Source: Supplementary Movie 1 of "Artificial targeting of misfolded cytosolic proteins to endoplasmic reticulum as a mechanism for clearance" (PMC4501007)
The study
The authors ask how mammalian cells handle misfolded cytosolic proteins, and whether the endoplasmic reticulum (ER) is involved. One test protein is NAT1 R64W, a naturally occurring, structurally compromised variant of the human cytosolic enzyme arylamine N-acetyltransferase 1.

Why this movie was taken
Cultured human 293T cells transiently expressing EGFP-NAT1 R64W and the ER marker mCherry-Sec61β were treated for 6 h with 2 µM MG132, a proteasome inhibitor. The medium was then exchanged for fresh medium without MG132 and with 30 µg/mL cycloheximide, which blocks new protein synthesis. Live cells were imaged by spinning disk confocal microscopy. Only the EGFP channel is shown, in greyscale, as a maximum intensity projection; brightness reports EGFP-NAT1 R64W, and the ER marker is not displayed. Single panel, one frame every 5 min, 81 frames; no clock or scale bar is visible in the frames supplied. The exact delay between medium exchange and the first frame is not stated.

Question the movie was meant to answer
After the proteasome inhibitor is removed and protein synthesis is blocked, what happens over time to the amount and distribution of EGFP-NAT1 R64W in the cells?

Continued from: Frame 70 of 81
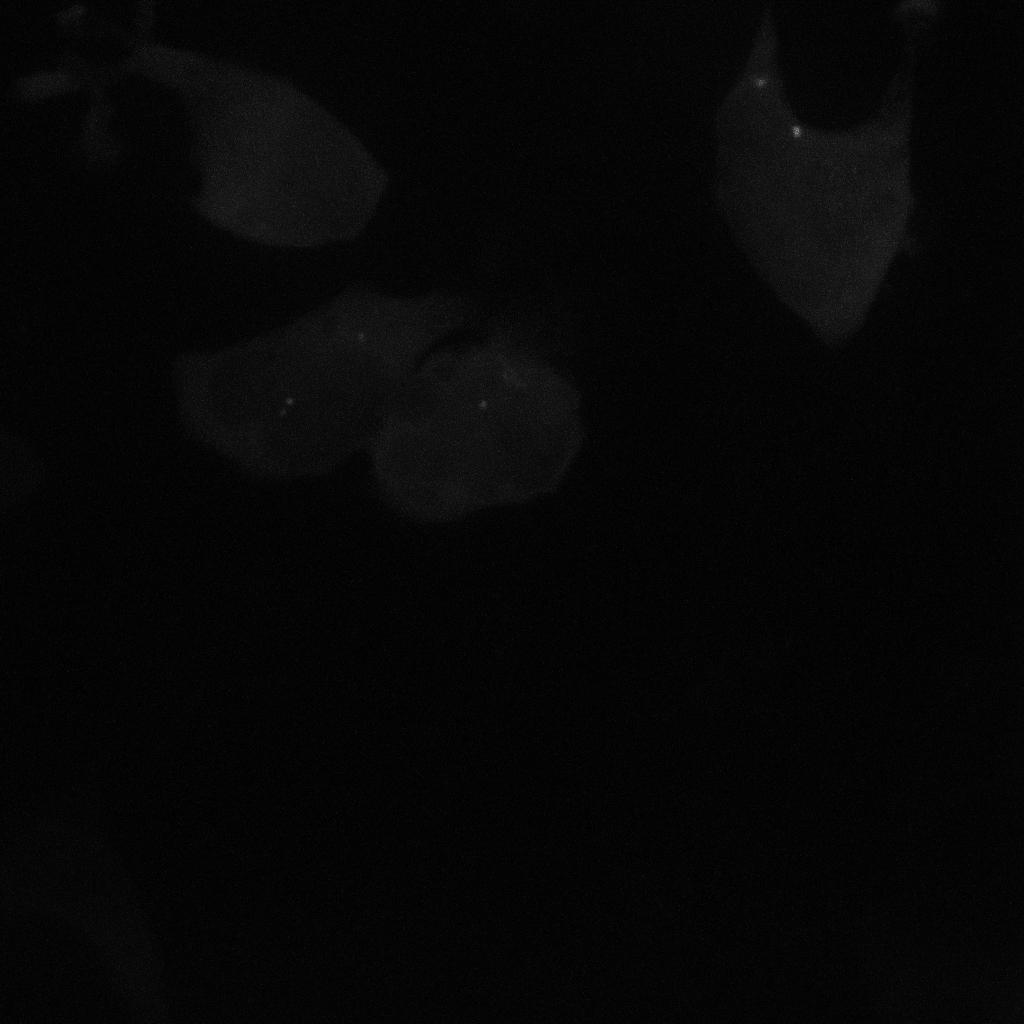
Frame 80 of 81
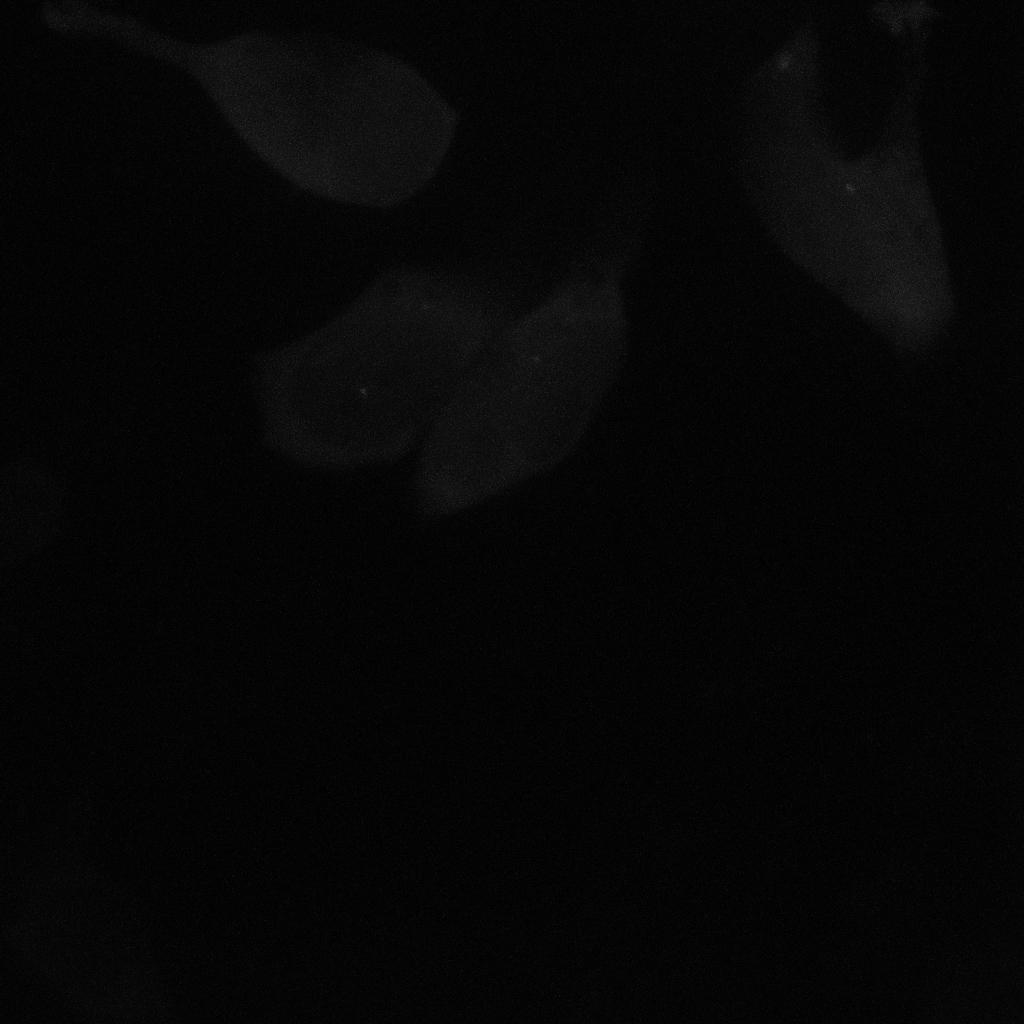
At 395 minutes the cells have cleared nearly all of their concentrated NAT1 R64W, leaving only pinpoint remnants. In the lower adjoining cell the last patch of the ringed unit disappears early in this interval and the focus fades steadily to a faint point, while the cell elongates and extends a process. The right-hand cell's main focus shrinks to a small dim spot, and a weak deposit stays near its tip.

In the upper adjoining cell, the smaller of the paired spots closes on the larger, lies apart again, dims and is lost from view by about 375 minutes. One small point is left from the focus, and a second, fainter point marks what remains of the old cluster. The focus therefore seems to have been two small bodies that cleared at different times.

The diffuse pool persists in all four cells, and the topmost cell, still inclusion-free, replaces its branches with one long process. The inclusions therefore behave as reversible stores in living cells. Disaggregation feeding recovered proteasomes is the likeliest route, but this movie cannot exclude autophagy or release of some protein into the diffuse pool.

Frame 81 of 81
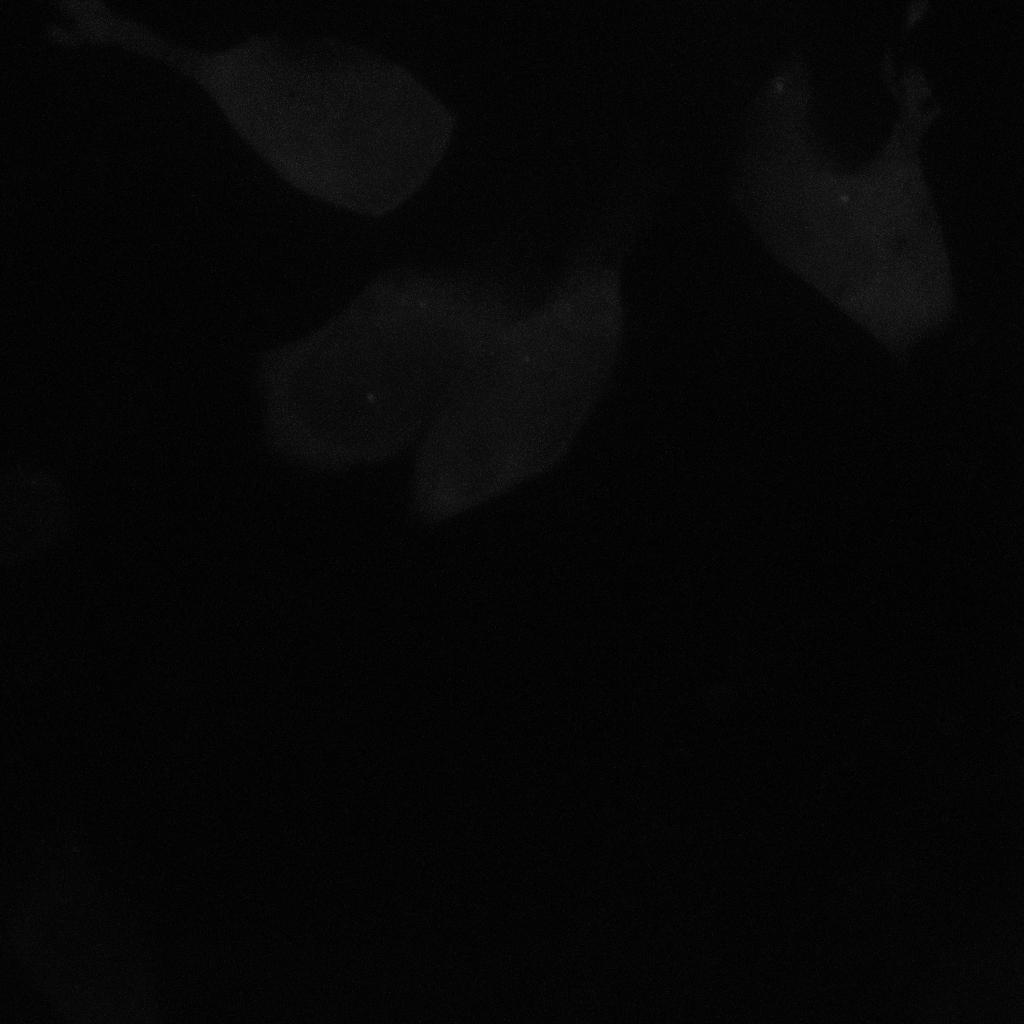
At 400 minutes little concentrated NAT1 R64W is left to clear, and the last five minutes bring movement but no distinct further loss. The pinpoint remnants in the paired and right-hand cells all persist, each shifting slightly, including the upper adjoining cell's faint cluster remnant beside its focus point. They were still fading over the previous half hour, so clearance is probably slow rather than finished. The right-hand cell draws back the tip carrying its small deposit, and the deposit moves inward with it, while its other process is reshaped. The cells therefore remain active.

Over the whole movie, the concentrated pool falls by about 99%, while the diffuse pool falls by less than a fifth in the topmost cell, about a third in the right-hand cell and roughly half in the paired cells. Most inclusion protein was thus removable after MG132 withdrawal, with compact foci outlasting the lobed deposits in the paired cells but not in the topmost cell. Proteasomal degradation after chaperone extraction fits best, but proving it would need a control with MG132 kept on, and the ER's role needs the undisplayed Sec61β channel.

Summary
293T cells normally refold misfolded cytosolic protein or degrade it through the ubiquitin–proteasome system. Six hours of MG132 left EGFP-NAT1 R64W in lobed inclusions, compact foci, scattered puncta and a dim diffuse pool. After washout, with synthesis blocked, the cells first mainly rearranged these stores for about 40 minutes, then drew them down at different times. They spread and retracted throughout while deposits turned, approached and separated.

Loss was measurable in the topmost cell by about 65 min and in the upper adjoining cell by 80 min, became clear in the lower one by about 115–125 min, and began in the right-hand cell only after about 175 min. Half of the concentrated signal was gone by about 130, 145, 175 and 220 min respectively. The topmost cell was free of inclusions by 295 min, and the others held only pinpoint remnants by 395–400 min. Compact foci outlasted the lobed deposits in the paired cells, but not in the topmost one. The remnants were still fading near the end, so a plateau is not shown.

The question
The concentrated NAT1 R64W falls by about 99% over 400 min, whereas the diffuse pool falls by less than a fifth in the topmost cell, a third in the right-hand cell and about half in the paired cells. The remaining protein is therefore mainly diffuse. Frames 1 and 17 show bright deposits, with loss already under way in two cells by frame 17; frame 33 shows uneven loss, frame 51 clear reduction and frame 81 near-complete clearance. Inclusions are reversible in these living cells. The topmost cell's steady diffuse signal argues against bleaching as the main cause, although released protein could have helped maintain it. In the companion recording without cycloheximide, deposits persist and their signal does not fall, so visible clearance goes with blocked resupply. The movie does not identify the degradation route. In other cells, aggregates of a destabilised GFP fusion are cleared by proteasomes without canonical autophagy (PMC11398357), and HSP70–HSP110 with UBQLN2 can pass aggregated clients to the proteasome (PMC5003816). Here that needs MG132-maintained and autophagy-inhibited controls and bleaching correction.

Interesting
The lower adjoining cell's inclusion contains ring-like units, and one loses over 80% of its signal at nearly constant diameter (about 210–335 min). Protein may coat a core or enclosed compartment and be extracted from a lasting shell. I am fairly sure of the rings, but unsure of their structure. Correlative electron microscopy with membrane, p62 and vimentin markers would test this.

The companion movie of the same cells adds the ER marker. At the start, the paired cells' lobed clusters overlap Sec61β-rich patches about 1.5 times brighter than their surroundings, while the large compact foci show little or no enrichment. In the upper adjoining cell a bright Sec61β patch remains after most NAT1 R64W there has gone. This suggests two kinds of deposit, but overlap in projection does not prove attachment or a role in clearance. Three-dimensional imaging and electron microscopy would test it.

Clearance timing differs by hours between cells, and foci and clusters move separately without visibly fusing. The right-hand cell began with about twice the concentrated load of the others and cleared last, which would fit a burden effect, but four cells cannot establish it. Single-cell proteasome reporters and a wider range of starting loads would separate backlog from proteasome recovery. Diffuse protein may be better folded or replenished by release; photoconverting inclusions alone would tell.

